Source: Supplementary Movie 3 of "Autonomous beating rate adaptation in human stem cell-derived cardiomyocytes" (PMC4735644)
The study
The authors make cardiomyocytes from human pluripotent stem cells, grow them as three-dimensional embryoid bodies, give them continuous electrical pulses for 7 days in a small bioreactor (0.5, 1 or 2 Hz, or none; 5 V/cm, 2 ms square pulses), and test how this affects their structure and their beating.

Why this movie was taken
It is the example for the 1 Hz group; companion movies show the unstimulated, 0.5 Hz and 2 Hz groups. According to the methods, such videos were taken with the pulses off, at least 20 min after stimulation stopped, at 37 °C. Single panel, grey-scale transmitted light (phase contrast in the methods), with no fluorescent marker, label, clock or scale bar. The cells are most likely from the hES02 embryonic stem cell line, but the caption does not say. Videos were recorded at 15 or 30 frames per second depending on the camera; which applies here is not stated. 408 frames.

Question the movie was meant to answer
With no pulses being applied, does the tissue move by itself, and if so, where, how often and how regularly?

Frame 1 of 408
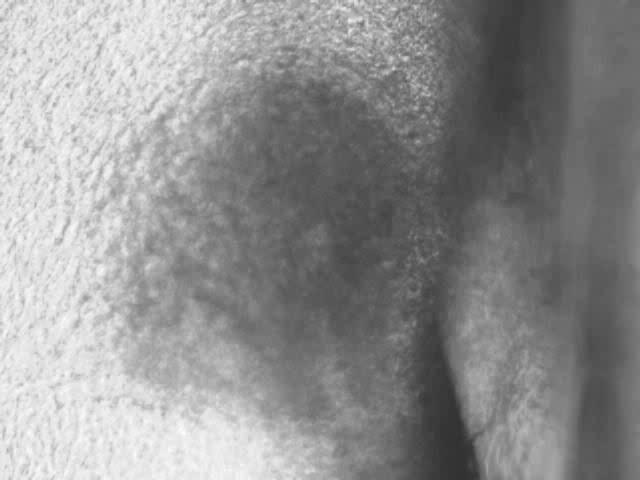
The embryoid body has settled into a dense mound of human stem-cell derivatives, so many cell layers deep at its core that little light passes. Around it a thin, grainy sheet, probably outgrown cells, lies on the substrate, with elongated textures curving around the mound's flank. The dim bands beside it are probably bioreactor hardware or out-of-focus tissue. Without a marker, the frame cannot say which cells are cardiomyocytes; embryoid bodies usually mix them with other lineages.

In such cardiomyocytes generally, pacemaker-like cells depolarise by themselves through HCN current and rhythmic calcium release from the sarcoplasmic reticulum. Gap junctions pass the action potential to neighbours, L-type channels admit calcium, ryanodine receptors release more, and troponin lets myosin pull on actin. SERCA and the sodium-calcium exchanger then clear calcium, and the tissue recoils. Non-contractile neighbours would be dragged along passively.

After a week paced at 1 Hz, the pulses are off, so any rhythm now must come from the tissue's own pacemakers, possibly reshaped by that training. One still cannot distinguish rest from contraction; this frame only sets the reference position. Beating would appear as brief, repeated displacement of the texture followed by return, and its extent would hint at how widely the cells are coupled.

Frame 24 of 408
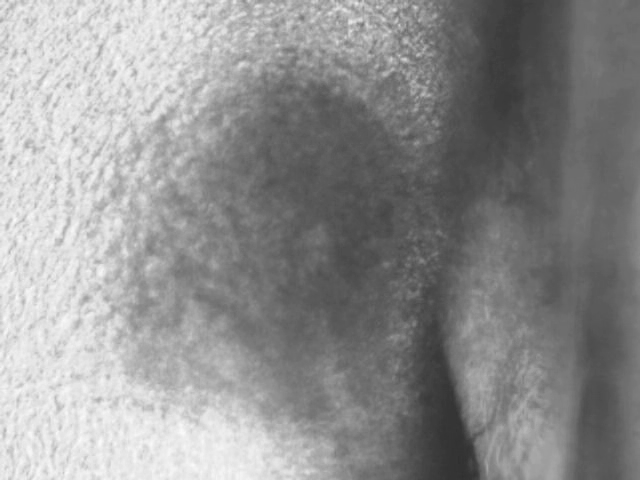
The embryoid body is mechanically quiet for most of this interval, then starts to move in its last frames. Up to about frame 20 the mound's margin, the pale patch in its core and the neighbouring tissue lobe all hold their positions. From frame 22 the outgrown sheet and the mound's lower margin are drawn very slightly away from the core, by well under 1% of the mound's width, towards tissue outside the field. At frame 24 the upper dome also begins to shift inward and the core dims faintly, probably the first sign of a beat.

The outward tug grows towards the edge of the field while the lobe's base stays still, so the tissue is being pulled; the view itself is not shaking. A second contracting area beyond the field could do this, but it cannot be seen.

The quiet part spans about 0.7 s at 30 frames per second or 1.3 s at 15, compatible with slow or intermittent spontaneous beating. If pacemaker-like cells are present, they were probably depolarising slowly while cytosolic calcium stayed low. Nothing here yet indicates that the 1 Hz training rhythm persists.

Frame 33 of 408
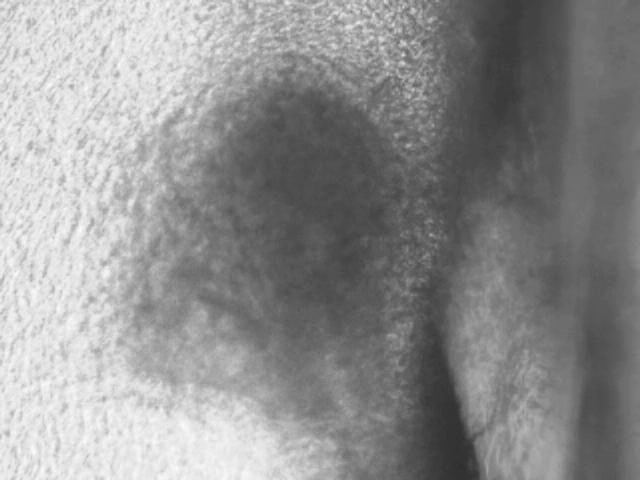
The embryoid body now contracts, the first clear beat of the movie. The upper dome and core move first, and the lower flank and adjoining sheet follow about one frame later. By frames 29 to 30 the core's pale patch has nearly vanished, the flank is drawn inward and fine streaks, probably strain lines or folds, cross the lower flank. Shortening takes about five frames (0.17 s at 30 frames per second, 0.33 s at 15), is held near its peak, and is only just beginning to ease at frame 33.

The darkening probably means that the tissue thickens as it shortens, so less light passes. Such speed fits a calcium-triggered twitch of many cardiomyocytes firing almost together, probably through gap junctions. The outgrown sheet moves towards the mound right to the edge of the field, in places further than the flank does, so parts of the flank or sheet may shorten themselves instead of only being pulled. The neighbouring lobe's near tip is drawn towards the mound while its base stays still, which looks like passive stretching.

With the pulses reportedly off, the trigger is presumably an internal pacemaker. One beat cannot give the rate. The early movement of the upper dome hints at where contraction begins, though motion does not map excitation.

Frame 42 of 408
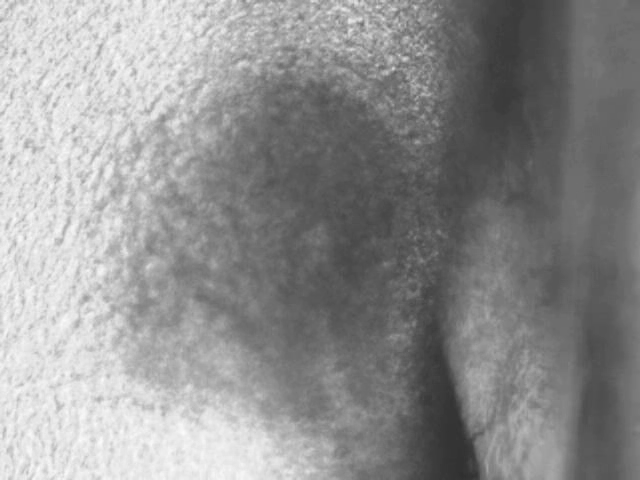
The embryoid body relaxes, completing the first beat. Most of the recoil falls between frames 33 and 37, when the core lightens, its pale patch re-emerges and the flank's texture spreads outward again. From 37 to 42 only small settling remains, and the fold-like streak on the lower flank softens. The return from peak shortening therefore takes roughly seven to ten frames against about five for the contraction: a brief hold, a fast recoil and then a slowing tail, as in a muscle twitch.

Underneath, the cardiomyocytes have probably repolarised, and SERCA and the sodium-calcium exchanger are lowering cytosolic calcium, so that troponin again blocks myosin from actin. Stretched matrix, titin and non-contractile neighbours could then pull the tissue back, so the recoil speed is not a pure measure of calcium removal.

Flank, core and outgrown sheet recover together, and the neighbouring lobe's tip slides back from the mound while its base stays fixed, as expected of tissue that was passively stretched. Near frame 36 the mound's lower margin slightly overshoots away from the core before settling, which could be a second small tug from outside the field. No second beat has started by frame 42, so the rate and regularity remain unknown.

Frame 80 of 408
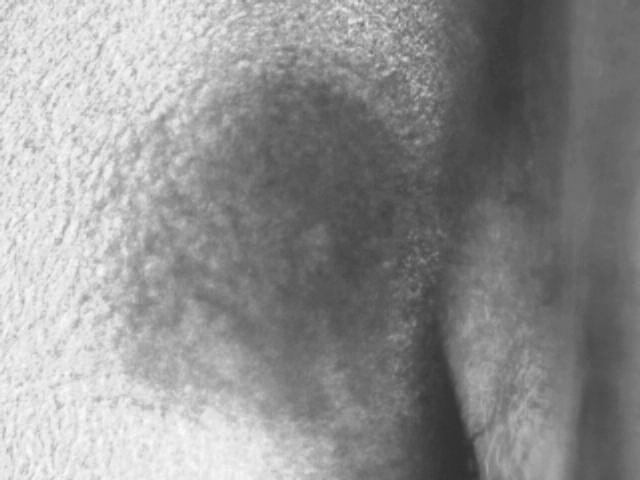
The embryoid body stays at rest after its first beat, in a long diastole-like pause that ends only at the last frame. The core's pale patch, the flank's folds and the mound's margin settle by a last trace of recoil and then hold their places. At frame 80 the upper dome and the sheet above it shift slightly inward, by less than a tenth of the first beat's movement, probably the start of a second contraction.

That start comes about 56 frames after the first, 1.9 s at 30 frames per second or 3.7 s at 15. At either rate, the tissue is not reproducing its 1 Hz training cadence in this cycle, though one interval cannot establish its usual rate or regularity.

Refractoriness alone probably does not explain such a pause, since the twitch relaxed long before. More likely, pacemaker-like cells were depolarising slowly, through weak HCN current or infrequent calcium release. They could also have been firing without capturing the surrounding muscle, which these frames cannot distinguish.

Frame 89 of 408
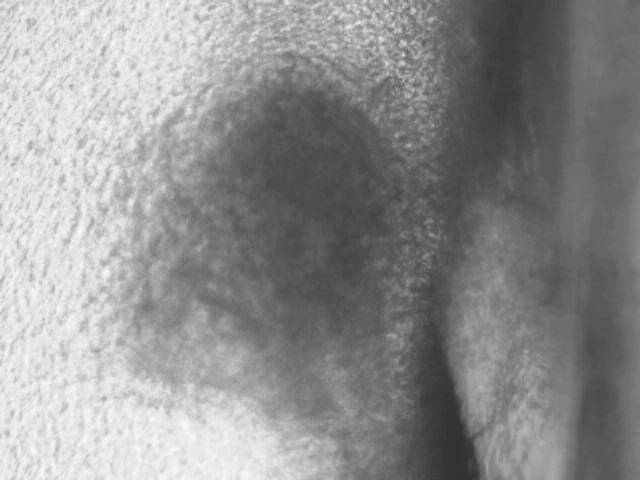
The embryoid body fires a second beat, confirming that its contraction recurs with the pulses reportedly off. Its core darkens sharply from frame 80 to 82, the flank is drawn inward, and shortening peaks around frames 85 to 86. By 89 the core's grain and the lower-flank streaks are just starting to ease, and the tissue is far from rest.

The two onsets are about 56 frames apart, 1.9 s at 30 frames per second or 3.7 s at 15, so this cycle runs at roughly 0.54 or 0.27 Hz, below the 1 Hz training rate. One interval cannot show regularity.

The second twitch repeats the first in size and order, again upper dome first and lower flank and sheet about one frame later, suggesting that a similar activation recruits much the same coupled muscle, with calcium handling recovered during the pause. Fine streaks also sharpen beside the neighbouring lobe's upper edge, and the lobe's tip is drawn towards the mound while its base stays fixed, probably because connecting tissue is pulled taut. This graded stretch does not look like a twitch of the lobe's own. The pacemaker's location remains unresolved.

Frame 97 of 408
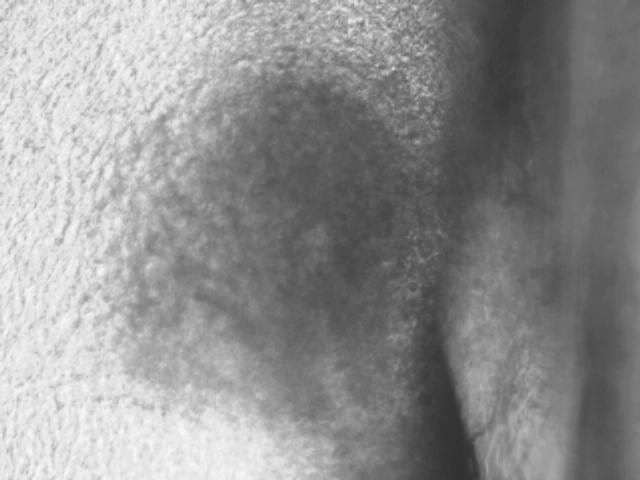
The embryoid body relaxes from its second beat, and the recoil closely repeats the first. Most of the return falls between frames 89 and 93, as the core lightens, its pale patch re-emerges and the flank spreads back outward. By 94 to 97 only slight settling remains.

From onset to the end of the fast recoil, each twitch takes about 12 to 14 frames (roughly 0.4 s at 30 frames per second or 0.9 s at 15), about a quarter of the 56-frame cycle, with a faint tail after it. The muscle is therefore mechanically near rest for most of each cycle, so the slow rate probably reflects infrequent pacemaker firing rather than slow relaxation. The matched decay suggests that cytosolic calcium is cleared to a similar degree each time, with passive elastic recoil contributing, although displacement does not measure calcium directly.

Flank, core and outgrown sheet again recover together, and the neighbouring lobe's tip slides back while its base stays fixed, as passively stretched tissue would. Regularity awaits a third onset, which a steady rhythm would place near frame 136.

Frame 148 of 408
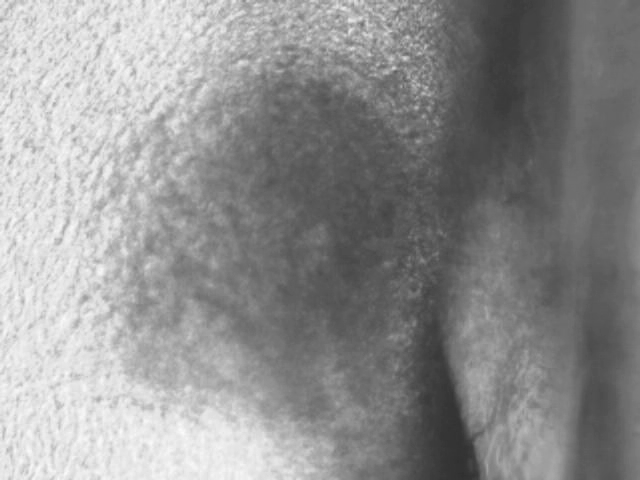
The embryoid body's main muscle stays relaxed throughout this interval and misses the third beat that a steady rhythm would have placed near frame 136. The core's pale patch shows no darkening and no inward pull.

The tissue is not wholly still, however. From about frame 113 to 121 the outgrown sheet and the mound's lower margin are drawn slightly away from the core, towards tissue beyond the field, and then return. This tug is only about a tenth as large as a main beat, grows towards the edge of the field and lasts roughly eight frames. It probably reports a separate contracting area outside the view that tugs this tissue mechanically; no main beat follows it here, so it does not capture the mound's muscle.

About 67 frames have now passed since the second onset, 2.2 s at 30 frames per second or 4.5 s at 15, against 56 frames for the first cycle. This cycle is therefore at least a fifth longer, the first sign that the rhythm is not strictly regular. The delay could come from slower pacemaker depolarisation, a later spontaneous calcium release, or a pacemaker that failed to excite the surrounding muscle; motion alone cannot separate these. Incomplete mechanical recovery is an unlikely cause, since the tissue was back near rest by frame 97.

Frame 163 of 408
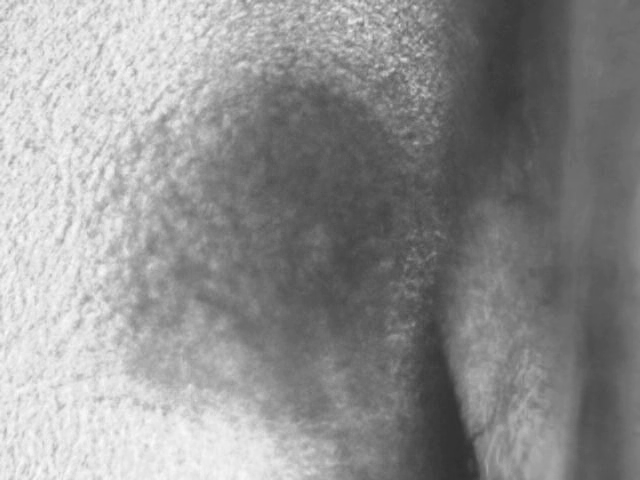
The embryoid body fires its third beat, late but complete, so the rhythm slowed rather than stopped. Its core starts to darken around frames 150 to 151, the flank is drawn inward to a peak near frame 155, and most of the recoil comes between 158 and 163, when the pale patch re-emerges and the tissue is close to rest.

This onset follows the second by about 70 frames, against 56 before: roughly 2.3 s at 30 frames per second or 4.7 s at 15. The interval argues against a simple dropped beat, since one steady pacemaker that missed a single capture should have excited the muscle only after about 112 frames. Slower pacemaker depolarisation, a later calcium release or interference from another pacemaker fits better.

The twitch keeps the same size, timing and order of movement despite the longer pause, with the upper dome leading and the lower flank and sheet following, so variable firing is probably driving a consistently coupled muscle. Streaks above the neighbouring lobe again sharpen and fade and the lobe's tip is drawn towards the mound and released, while its base stays fixed, consistent with passive pulling.

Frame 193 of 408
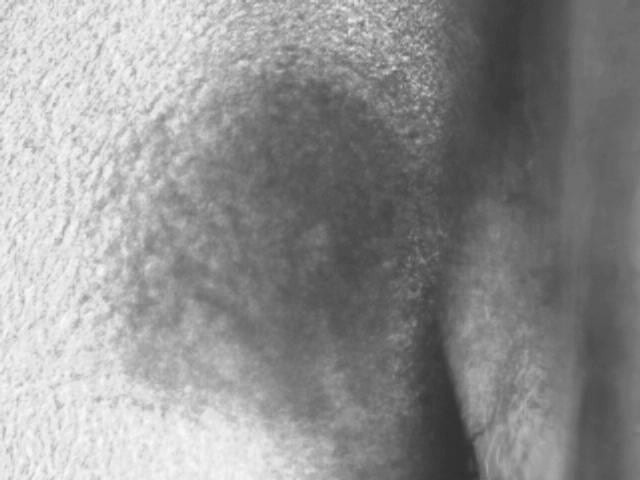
The embryoid body finishes settling after its third beat and then rests. Only slight recoil remains between frames 163 and 168, as the core's pale patch and the flank's texture reach their resting places. No renewed darkening or inward pull follows through frame 193, so the main muscle does not fire again.

From about frame 185 to 192 the outgrown sheet and the mound's lower margin are again drawn slightly away from the core and released, much like the tug near frame 117: about a tenth of a main beat, and strongest towards the field's edge. Its recurrence makes a second contracting area beyond the view more likely. It again excites no main beat, so that area is probably linked to this tissue by mechanical pull and is not driving it.

The return to the same resting position suggests that the muscle again relaxes fully, with no residual shortening building up from beat to beat. About 42 frames have passed since the third onset (roughly 1.4 s at 30 frames per second or 2.8 s at 15), so this cycle also outlasts the 1 Hz training period. Pacemaker-like cells are probably still depolarising. A cycle like the first would bring the next onset near frames 206 to 207, one like the second near 220 to 221.

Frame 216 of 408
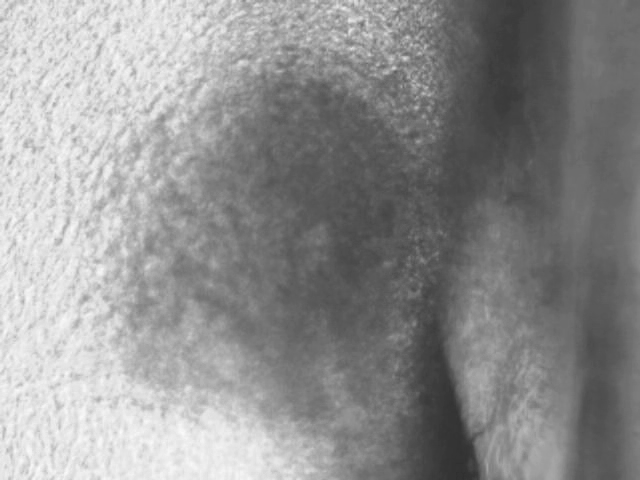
The embryoid body stays relaxed, and its third cycle has now outlasted the first. The core's pale patch, the flank's texture and the neighbouring lobe keep their resting places through frame 216. No contraction came near frames 204 to 207, where a 56-frame cycle would have put it, and a full twitch would be too long to slip between the sampled moments.

Some 65 to 68 frames have passed since the third onset (about 2.2 s at 30 frames per second or 4.4 s at 15), close to the whole second cycle. The long second cycle was therefore not a single delay followed by an immediate return to the first interval. The pacemaker has probably shifted to slower firing, through slower diastolic depolarisation or later calcium release, though failed capture of the muscle remains possible. Only the next onset can show whether the rhythm is settling near the second interval or slowing further.

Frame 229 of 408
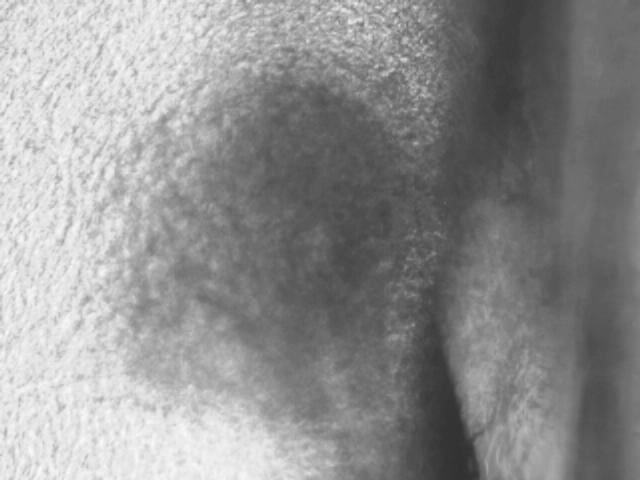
The embryoid body fires its fourth beat, after another long cycle. The core is already darkening by frame 218, shortening is greatest around 220 to 223 as the pale patch fades and the flank is pulled inward, and by 229 the patch has largely returned, with slight recoil remaining.

This onset follows the third by about 66 frames (2.2 s at 30 frames per second, 4.4 s at 15), a little shorter than the 70 frames before it and still well above the 56 of the first cycle. The pacemaker has thus stayed slow for two cycles without holding a fixed interval, which fits one site whose depolarisation varies; competition between sites is not excluded, and three cycles are few.

The twitch again starts in the upper dome and core and reaches the lower flank and sheet about one frame later, as in every beat so far, consistent with stable gap-junction coupling and an unchanged starting region. Streaks above the neighbouring lobe tighten and ease, and the lobe's tip is pulled towards the mound and released while its base stays fixed, which looks passive.

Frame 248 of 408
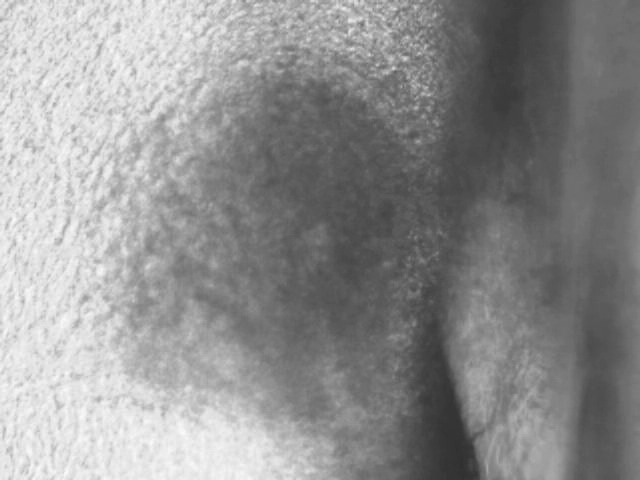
The embryoid body completes its recoil from the fourth beat and returns to rest. Only slight settling remains in the core, as its pale patch clears and the flank eases outward. Patch, lower-flank fold and neighbouring lobe then keep their places through frame 248.

Until about frame 235, however, the sheet and the mound's lower margin sit slightly away from the core before easing back, with the size and direction of the tugs near frames 117 and 188. This is probably the same outside pull falling on the tail of the recoil.

The core itself does not shorten again. In other cardiomyocytes, calcium overload can make the sarcoplasmic reticulum release calcium soon after a beat, sometimes triggering a small extra contraction; the core gives no sign of this, though motion would miss a release too weak to shorten the tissue. The muscle has probably lowered its calcium enough to relax fully, and the pacemaker cells are depolarising towards their next firing.

About 31 frames have passed since the fourth onset, too few to test the rhythm. Another cycle like the last two would bring the next beat near frames 283 to 288; one like the first, near 273 to 274.

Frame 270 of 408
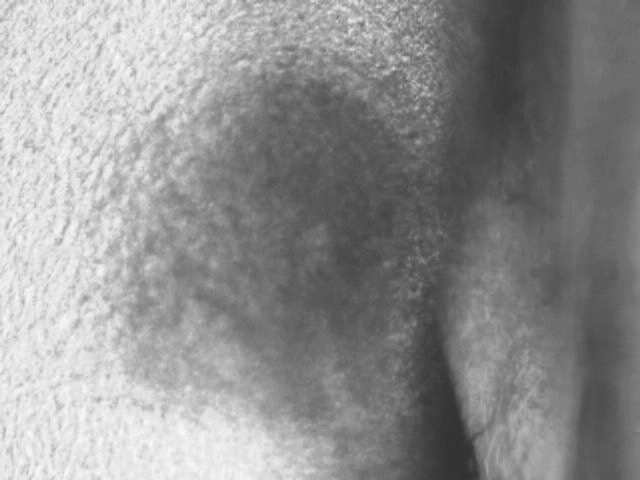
The embryoid body stays at rest until the very end of this interval, continuing the pause after its fourth beat. The core's pale patch, the lower-flank fold and the neighbouring lobe hold their positions, and a full twitch would have lasted long enough to be seen. At frame 270 the upper dome and the sheet above it shift inward by a few per cent of a full beat, without darkening of the core, so a fifth contraction is probably just beginning.

That would put it about 53 to 54 frames after the fourth onset (1.8 s at 30 frames per second or 3.6 s at 15), close to the first cycle and shorter than the two that followed, though so small a shift needs the next frames to confirm it. No early extra beat has interrupted diastole, which fits one dominant pacemaker reaching threshold again. Membrane voltage and any weak calcium release remain invisible here.

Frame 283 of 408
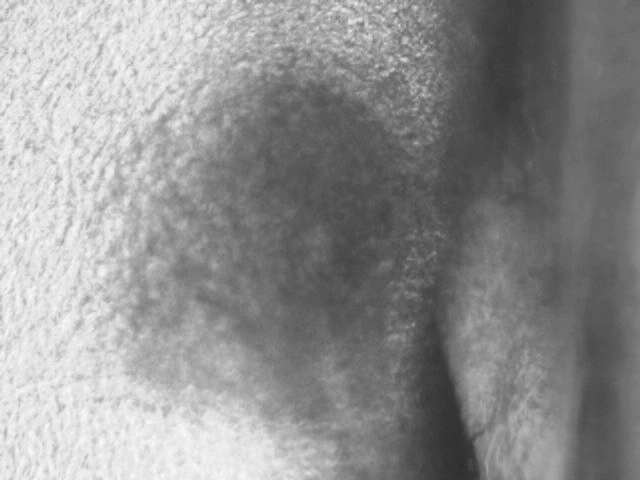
The embryoid body fires its fifth beat, early enough to show that its rhythm has not settled at the slower pace. The core is already darkening by frame 272, shortening is greatest around 274 to 277, and by 283 the pale patch has returned and the flank has almost spread back.

This onset follows the fourth by about 54 frames (1.8 s at 30 frames per second, 3.6 s at 15), close to the first cycle. The four cycles now run 56, 70, 66 and 54 frames, two shorter and two longer.

The pacemaker's rate probably drifts, through varying diastolic depolarisation or calcium release. A shift between distant pacemaker sites fits less well, because the movement has begun in the upper dome and reached the lower flank and sheet in the same order in all five beats. Unrecognised 1 Hz pacing would tend to lock intervals to whole pulse periods, so this variation favours spontaneous firing. The twitch itself is similar, suggesting stable coupling downstream.

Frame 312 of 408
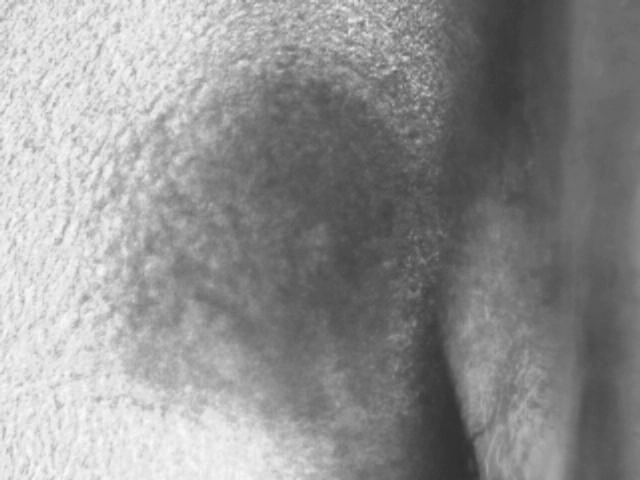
The embryoid body finishes relaxing after its fifth beat, then returns to diastole-like rest. Slight settling remains until about frame 288, as the core's pale patch clears and the flank eases outward; meanwhile the lower margin is again drawn briefly away from the core, as after the fourth beat, probably by the same outside pull. Patch, lower-flank fold and neighbouring lobe then hold their places through frame 312, and the core shows no aftercontraction.

The shorter fourth cycle has thus left no visible residual shortening, so calcium removal and elastic recoil probably keep up easily at this rate, although motion does not measure calcium.

From first to fifth onset, the four cycles average 61 to 62 frames (about 0.5 Hz at 30 frames per second, 0.24 Hz at 15), so the tissue's own pacemaker is averaging well below the 1 Hz training rate. Some 41 frames have passed since the last onset, too few to test the drift. A shorter cycle would bring the sixth beat near frames 325 to 327, a longer one near 337 to 341.

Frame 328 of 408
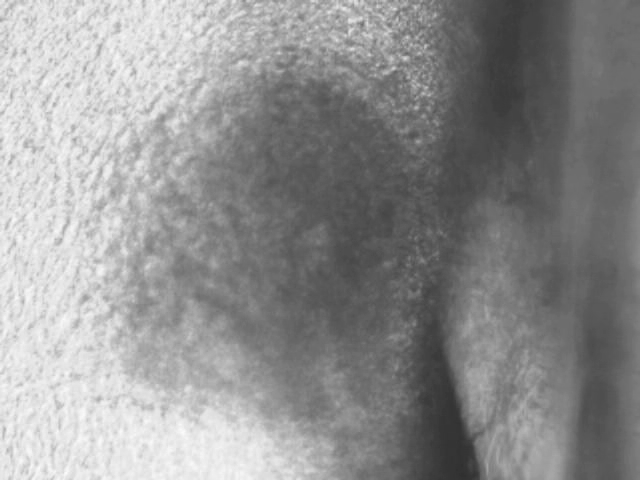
The embryoid body is still in its pause after the fifth beat, and this cycle has now lasted about as long as the shorter ones. The core's pale patch, the lower-flank fold and the elongated textures along the flank keep their resting places through frame 328. A full twitch would have lasted too long to be missed, and the neighbouring lobe also stays still.

Some 56 to 58 frames have passed since the fifth onset (about 1.9 s at 30 frames per second, 3.7 to 3.9 s at 15). This reaches the end of the window that a short cycle predicted, so the pacemaker is probably not speeding up progressively after its shortened fourth cycle. A beat starting right now would still count as a short cycle, and the tissue's slight softness at the end cannot settle that. Pacemaker-like cells are presumably near threshold, but their voltage and calcium are invisible here. A longer cycle would bring the next onset near frames 335 to 343.

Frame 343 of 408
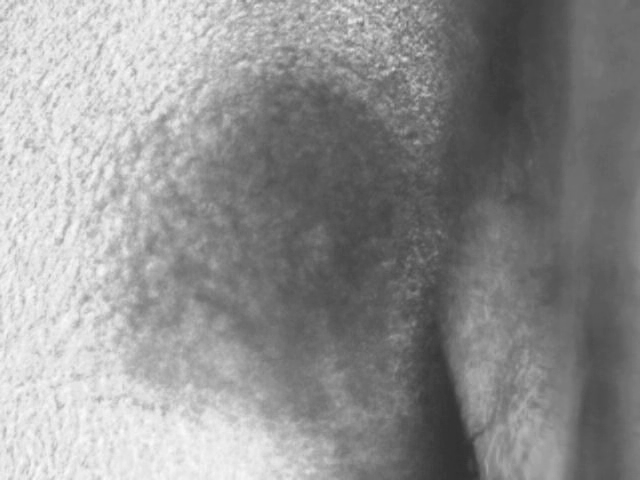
The embryoid body fires its sixth beat, only slightly later than a short cycle predicted and ahead of the long-cycle window. The core is already strongly darkened by frame 331 and is most compact near 333, with the flank drawn inward. Most of the recoil falls between 335 and 341, and by 343 the pale patch is back and the tissue is nearly at rest.

This onset follows the fifth by about 58 frames (1.9 s at 30 frames per second, 3.9 s at 15). The cycles so far run short, long, long, short, fairly short, so the pacemaker's rate neither alternates beat by beat nor accelerates steadily. Slow modulation of diastolic depolarisation or calcium release would fit, though five cycles cannot exclude chance variation.

The average stays near 61 frames, below the training rate. Core, flank and outgrown sheet again shorten in the same order, and the streaks above the neighbouring lobe tighten and ease as the lobe's tip is pulled towards the mound and released, its base unmoved. The excitable, coupled muscle therefore appears unchanged while its timing varies.

